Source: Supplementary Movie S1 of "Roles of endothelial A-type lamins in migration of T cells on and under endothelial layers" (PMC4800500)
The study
The authors put activated mouse CD4+ T cells (DO11.10 blasts) onto confluent layers of mouse bEnd.3 endothelial cells, stimulated with TNF-α, in a flow chamber. They reduce A-type lamins in the endothelial cells with siRNA and test what this does to T cell movement.

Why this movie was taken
It is part of the set-up of the imaging method. The same field is shown in two label-free modes: differential interference contrast (DIC) on the left, interference reflection microscopy (IRM) on the right. DIC is focused on the endothelial layer, which is about 5 µm thick; objects slightly out of focus can show dark shadows. IRM gives signal only from objects within about 100 nm of the surface. The siRNA condition of this endothelial layer is not stated. Yellow and black arrows are drawn on some frames; their meaning is not stated. Printed clock mm:ss, 00:00 to 07:20, 23 frames (about 20 s apart). Scale bar 10 µm.

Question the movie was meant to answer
Can the position of a T cell relative to the endothelial layer be told from DIC images, and how does its appearance in DIC compare with IRM over time?

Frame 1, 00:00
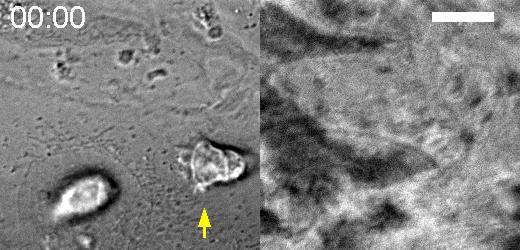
Activated CD4+ T cells are crawling over a confluent bEnd.3 endothelial layer that TNF-α has inflamed. In such layers, TNF-α is known to raise adhesion molecules such as ICAM-1 and VCAM-1. T cells bind these through LFA-1 and VLA-4, polarise, and push out actin-rich protrusions as they search for a place to cross, either at a junction or through an endothelial cell body. A T cell that gets through spreads in the narrow space between the endothelium and its substrate. Endothelial lamin A/C stiffens the nucleus, so it could affect how easily T cells move over or under it. This movie tests whether the two positions can be told apart.

Two T cells are present, and both appear to be mainly above the endothelium. One is compact and elongated, with a heavy dark shadow around it in DIC, as expected for a cell standing above the focused layer. The arrowed cell is broader and ruffled, with small projections at one end and shadow mostly along one flank, so it is probably probing the surface, though early insertion cannot be excluded. Neither has a distinct footprint in IRM at its matching position. The dark, irregular patches there are probably the endothelial cells' own close contacts with the substrate.

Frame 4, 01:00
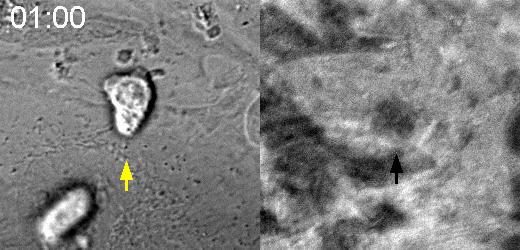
The arrowed T cell has probably begun to cross the endothelium. It crawled roughly 15–20 µm across the layer with ruffling projections, slowed in the last 20 s, and contracted from a broad shape to a pear shape. Only at 01:00 does IRM show a new, rounded dark patch about 6 µm wide beneath it. The simplest reading is that a protrusion has passed through the endothelium and spread within about 100 nm of the substrate. The T cell pressing the endothelial membrane down is an alternative, which persistence and growth of the patch would weaken. Most of the cell still stands above the layer, since DIC retains its bright body and flank shadow.

The second T cell rounds up and re-elongates with its heavy shadow and no matching footprint, so it remains on top. At the field's edge, a thin, shadowless outline beside a dark IRM patch may be another T cell already underneath.

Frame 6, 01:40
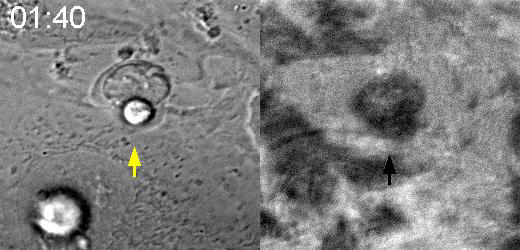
The arrowed T cell is now well into diapedesis, with most of its body moved beneath the endothelium within 40 s. At 01:20 its upper part had rounded up while a thin veil emerged on one side. By 01:40 the veil has become a broad, flat cell outline with almost no shadow and visible internal texture, leaving only a bright, shadowed knob about 4 µm wide above the layer. The matching IRM patch persists and widens from about 6 to 10 µm, which weakens the idea that the T cell was merely pressing the endothelium down.

Actin-driven spreading underneath, together with rear contraction by myosin II, probably pulls the remaining cell through a narrow opening. The nucleus may already be through, since the oval within the flat part could be nuclear, but this is unlabelled. The route, junctional or through an endothelial cell, cannot be told.

The second T cell rounds up but stays heavily shadowed, without a matching new footprint, so it is still on top.

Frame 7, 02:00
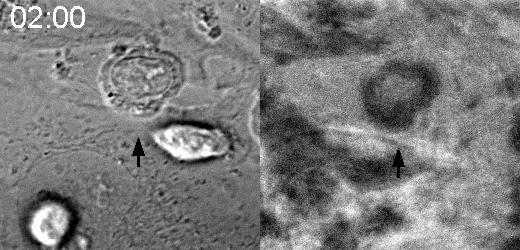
The arrowed T cell has now probably completed diapedesis, about a minute after its first footprint appeared. Its last knob above the endothelium has gone, leaving a flat, nearly shadowless cell with a granular patch where the knob was, probably the retracted rear and its organelles. The arrow turns black at this step, which may mark the "under" state.

The IRM footprint stays about 10 µm wide but shifts 2–3 µm away from the entry site and becomes a dark ring with a paler centre. The T cell's margin therefore probably holds closest to the substrate, while its middle lies slightly higher. That centre roughly matches the inner oval in DIC, consistent with a nucleus now beneath the endothelium, though it is unlabelled.

An elongated T cell about 11 µm long has appeared nearby, far too large to be the vanished knob, so it probably arrived by crawling or in the flow. Its bright body and shadow, without a matching dark footprint, place it on top, as does the second T cell's persistent heavy shadow.

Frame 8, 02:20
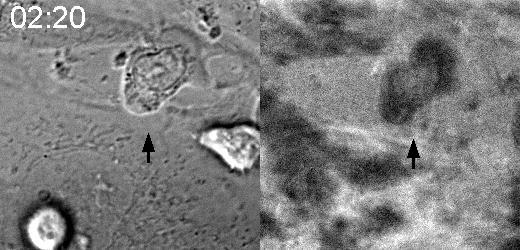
The arrowed T cell has switched from entering to crawling beneath the endothelium. Its IRM footprint changes from a rounded ring to an elongated, two-lobed patch. One side advances 4–5 µm as a new dark lobe, and the opposite flank withdraws by 3–4 µm. In DIC this lobe matches only a faint, thin outline beyond the granular cell body, so it is probably an actin-driven lamella squeezed between endothelium and substrate. DIC alone could easily miss it, and IRM shows it clearly.

The inner oval shifts with the body and still roughly overlies the paler middle of the footprint, supporting a nucleus carried along slightly above the substrate. No bright, shadowed part has reappeared, which strengthens the reading that crossing is complete.

The newcomer T cell travels 7–8 µm in 20 s, becomes wedge-shaped and partly leaves the field. Its shadow and lack of matching footprint keep it on top, and flow may assist it. The second T cell stays rounded and above.

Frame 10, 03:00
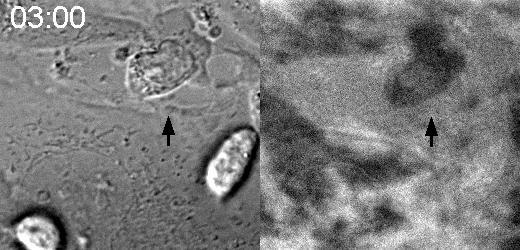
The arrowed T cell keeps crawling beneath the endothelium, with its front leading and its body following. By 02:40 its IRM footprint has pushed out a dark lobe, roughly 2–3 µm beyond the earlier front. By 03:00 this lobe is joined to the main footprint by a narrow waist, while the opposite margin has withdrawn by a similar distance. Actin polymerisation probably drives the lobe and myosin II retracts the rear. In DIC the lobe is only a faint, shadowless veil beyond the granular body.

The inner oval follows the front, still over the paler part of the footprint. A notch now indents the body's leading side, perhaps where the bulky nuclear region meets resistance from the endothelial cell above, though a change in T cell shape alone could explain it.

A heavily shadowed, elongated T cell fills the spot the newcomer nearly vacated at 02:40. If it is the same cell, its return argues against simple drift with flow. It and the second T cell, edging out of view, lack matching footprints and remain on top.

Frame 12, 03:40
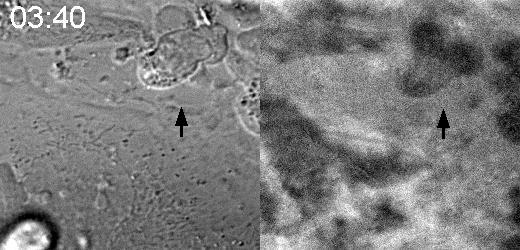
The arrowed T cell is still crawling beneath the endothelium, and its front has split into two lobes. The lobe that was leading at 03:00 hardly advances and becomes a discrete round footprint. Between 03:20 and 03:40 a second dark lobe pushes out about 3 µm to its side, while the rear withdraws about 2 µm. The rear footprint also pales, so the rear is probably loosening its close contact as myosin II contracts. Both lobes now match thin, shadowless outlines in DIC. The cell probably has competing actin-driven fronts and has not yet committed to one.

The smooth inner oval lies ahead of granules gathered at the rear, fitting a nucleus in front of an organelle-filled uropod. The earlier notch has smoothed out, so any resistance there was brief.

The shadowed, elongated T cell is gone by 03:20, leaving no footprint; it crawled away or detached in the flow. At the same edge, a flat, granular, shadowless cell advances with growing dark IRM patches, supporting another T cell underneath. It was already present at 03:00, so it is not the vanished cell.

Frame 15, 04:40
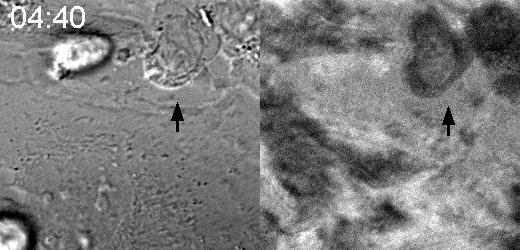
The arrowed T cell tries one front, abandons it and repolarises, all still beneath the endothelium. By 04:00 its round lobe has withdrawn and the side lobe has taken over, spreading until its IRM footprint merges with that of the neighbouring under-layer T cell through 04:20. By 04:40 that extension has largely pulled back and the body has re-extended toward the first lobe's side, so the two footprints only touch at a narrow point with pale wedges on either side. Contact with the neighbour, or tight space there, may have prompted the turn, but a spontaneous switch between competing actin fronts is equally possible.

The granular rear barely moves, and its close contact darkens again, so my earlier reading that the rear was letting go was premature. The footprint is again a dark rim around a paler centre, matching the DIC oval, probably the nucleus.

A bright, shadowed T cell enters by 04:00, passes beside the arrowed cell and moves on by 04:40 without a matching footprint, so it is on top. The second T cell, at the field's edge, still has its bright body and heavy shadow, but at 04:40 IRM begins to darken under it where the signal had been bright. It may be inserting its first protrusion, the same order the arrowed cell showed.

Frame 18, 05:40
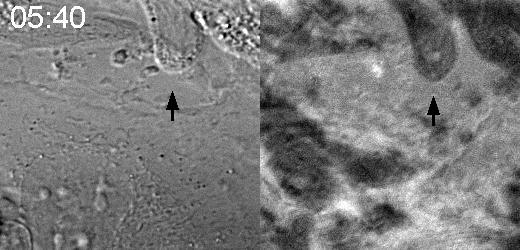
The arrowed T cell has resolved its competition between fronts and now migrates in one direction beneath the endothelium. Its granular rear stays put until 05:00, then retracts about 3 µm by 05:40, while the IRM footprint narrows from an oval to a tongue running out of the field. Actin-driven advance at the unseen front, followed by myosin II contraction of the uropod, probably explains this order. The under-layer neighbour lies alongside, shadowless but dark in IRM, still touching at 05:00 and separated by a continuous pale gap from 05:20.

Far from this pair, the second T cell at the field's edge probably completes its own crossing. By 05:00 the IRM signal beneath it has turned from brighter than its surroundings to strongly dark, and this footprint extends about 5 µm into the field at 05:20 and 7–8 µm at 05:40. DIC follows later: the bright body and dark halo fade through 05:20 and a thin, flat outline takes their place at 05:40. From first darkening to flattening takes about a minute, much as in the arrowed cell, although much of this cell lies outside the view.

The on-top T cell crawls out of view by 05:40 without a matching footprint.

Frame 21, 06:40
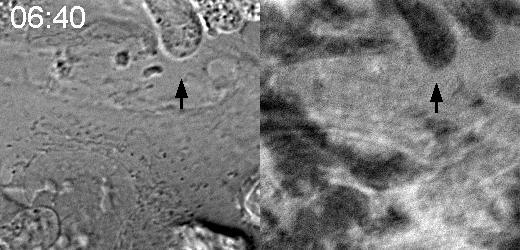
The second T cell, which probably crossed at the field's edge far from the arrowed pair, now behaves as an under-layer migrant. Its flat, granular, shadowless body advances about 4–5 µm in DIC, while the rounded dark IRM footprint ahead of it advances about 9–10 µm in the same minute. DIC shows only a very faint contour there, so this is probably an actin-driven lamella outrunning the cell body under the endothelium; a change in endothelial contact is less likely. This strengthens the reading of a second crossing.

The arrowed T cell withdraws its rear by only about 2 µm, mostly in the last 20 s. Its footprint narrows and darkens, first at the rear (06:20) and then evenly, losing its paler part. The uropod therefore still holds close to the substrate while being pulled forward, probably by myosin II. Its neighbour also retracts, and its footprint shrinks with it.

Two more T cells enter on the opposite side, one by 06:20 and another by 06:40. The first is bright and heavily shadowed and advances without a matching footprint, so it is on top; the second has only its bright edge in view, also without a new dark patch.

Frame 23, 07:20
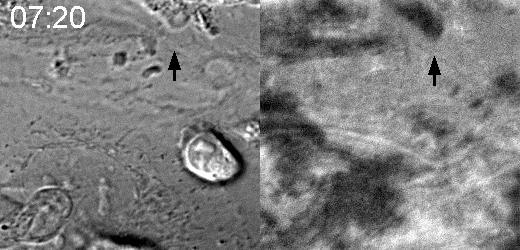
The same endothelial layer now carries T cells in both states. The arrowed T cell finishes its passage through the field, still underneath, as its rear moves steadily forward by about 5 µm. The rear footprint stays dark while it shortens, so the uropod keeps close contact as the cell pulls it along. The neighbour withdraws from the field too: its granular DIC body and its dark IRM footprint shrink toward the edge together and are almost gone by 07:20. The ragged structure now exposed where it had been was already on the layer at 00:00, before any T cell reached it, so it is not part of the neighbour.

The T cell thought to have crossed second brings its smooth oval, probably its nucleus, a few µm forward behind a much broader footprint. By 07:00 the footprint has erased a pale strip and merged with a neighbouring dark patch. A spreading lamella could explain this, though endothelial contacts may contribute.

Of the two T cells that entered last, the later one crawls fully into view behind a thin ruffled margin, bright, heavily shadowed and without a matching footprint, so it is on top. The earlier one, equally shadowed, slips out along the field's edge. DIC therefore distinguishes the cell bodies well, but under-layer lamellae need IRM.

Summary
Activated T cells crawl over the TNF-α-stimulated endothelium, and some pass through to migrate between it and the substrate. The arrowed T cell crawls on top from 00:00, contracts, and gains an IRM footprint at 01:00. Its body flattens beneath the layer at 01:40, and no part remains above at 02:00, so visible transit takes about a minute. Actin-driven spreading below and myosin II contraction behind probably power this; in other work, T cells need myosin IIA to bring the nucleus through (PMC3777879).

Underneath, the cell pushes out a lobe (02:20–03:00), splits its front (03:40), withdraws one extension after meeting an under-layer neighbour (04:40), then leaves with its rear following (05:00–07:20). The second T cell probably crosses at the field edge: IRM begins to darken beneath it at 04:40, its body is flat by 05:40, and its footprint then advances ahead of it. Other T cells stay on top while in view, showing that the layer carries both states at once. The crossing route stays unresolved, and with the siRNA condition unstated, nothing follows about lamins.

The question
The movie answers clearly for cell bodies and partly for fine protrusions. On-top T cells are bright and heavily shadowed in DIC without a matching footprint (00:00, 03:00, 07:20). Under-layer cells are flat and textured, nearly shadowless, and dark in IRM. The 02:00 frame shows both states side by side, and the arrowed cell converts from one to the other between 01:00 and 02:00.

DIC is weaker for first insertion (01:00, and probably 04:40) and thin lamellae (02:20–03:00, 06:00–06:40), which IRM reveals better. IRM also has limits: endothelial contacts are dark too, and a footprint that merges with them or with another T cell's loses its outline (04:00–04:20, 07:00). Few cells were followed, without an independent label.

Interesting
The arrowed T cell's footprint forms a dark ring around a paler centre (02:00) that roughly matches the DIC oval. The nuclear region may arch above the substrate while the margin adheres. I am moderately confident; DNA and membrane labels with multi-wavelength IRM would test it.

The arrowed T cell changes direction after its footprint merges with its neighbour's (04:00–04:20); the two then touch only narrowly and separate fully by 05:20. Contact or confinement may repolarise it, and in related endothelial layers focal adhesions confine and steer T cells underneath (PMC5810271). My confidence is low, since this is one event and fronts can switch spontaneously. Tracking F-actin-labelled T cells through many encounters, compared with isolated cells, would test it.

A pale band in the endothelium's IRM pattern, already faintly present at 00:00, brightens by 02:00–03:00 and then persists, shifting about 1 µm by 07:20, away from the under-layer footprints. The endothelial base may be lifting or rearranging its contacts, perhaps in response to T cells. My confidence is low, because the layer also changes on its own; labelled endothelial membrane and paxillin, compared with layers lacking T cells, would show whether contacts change.

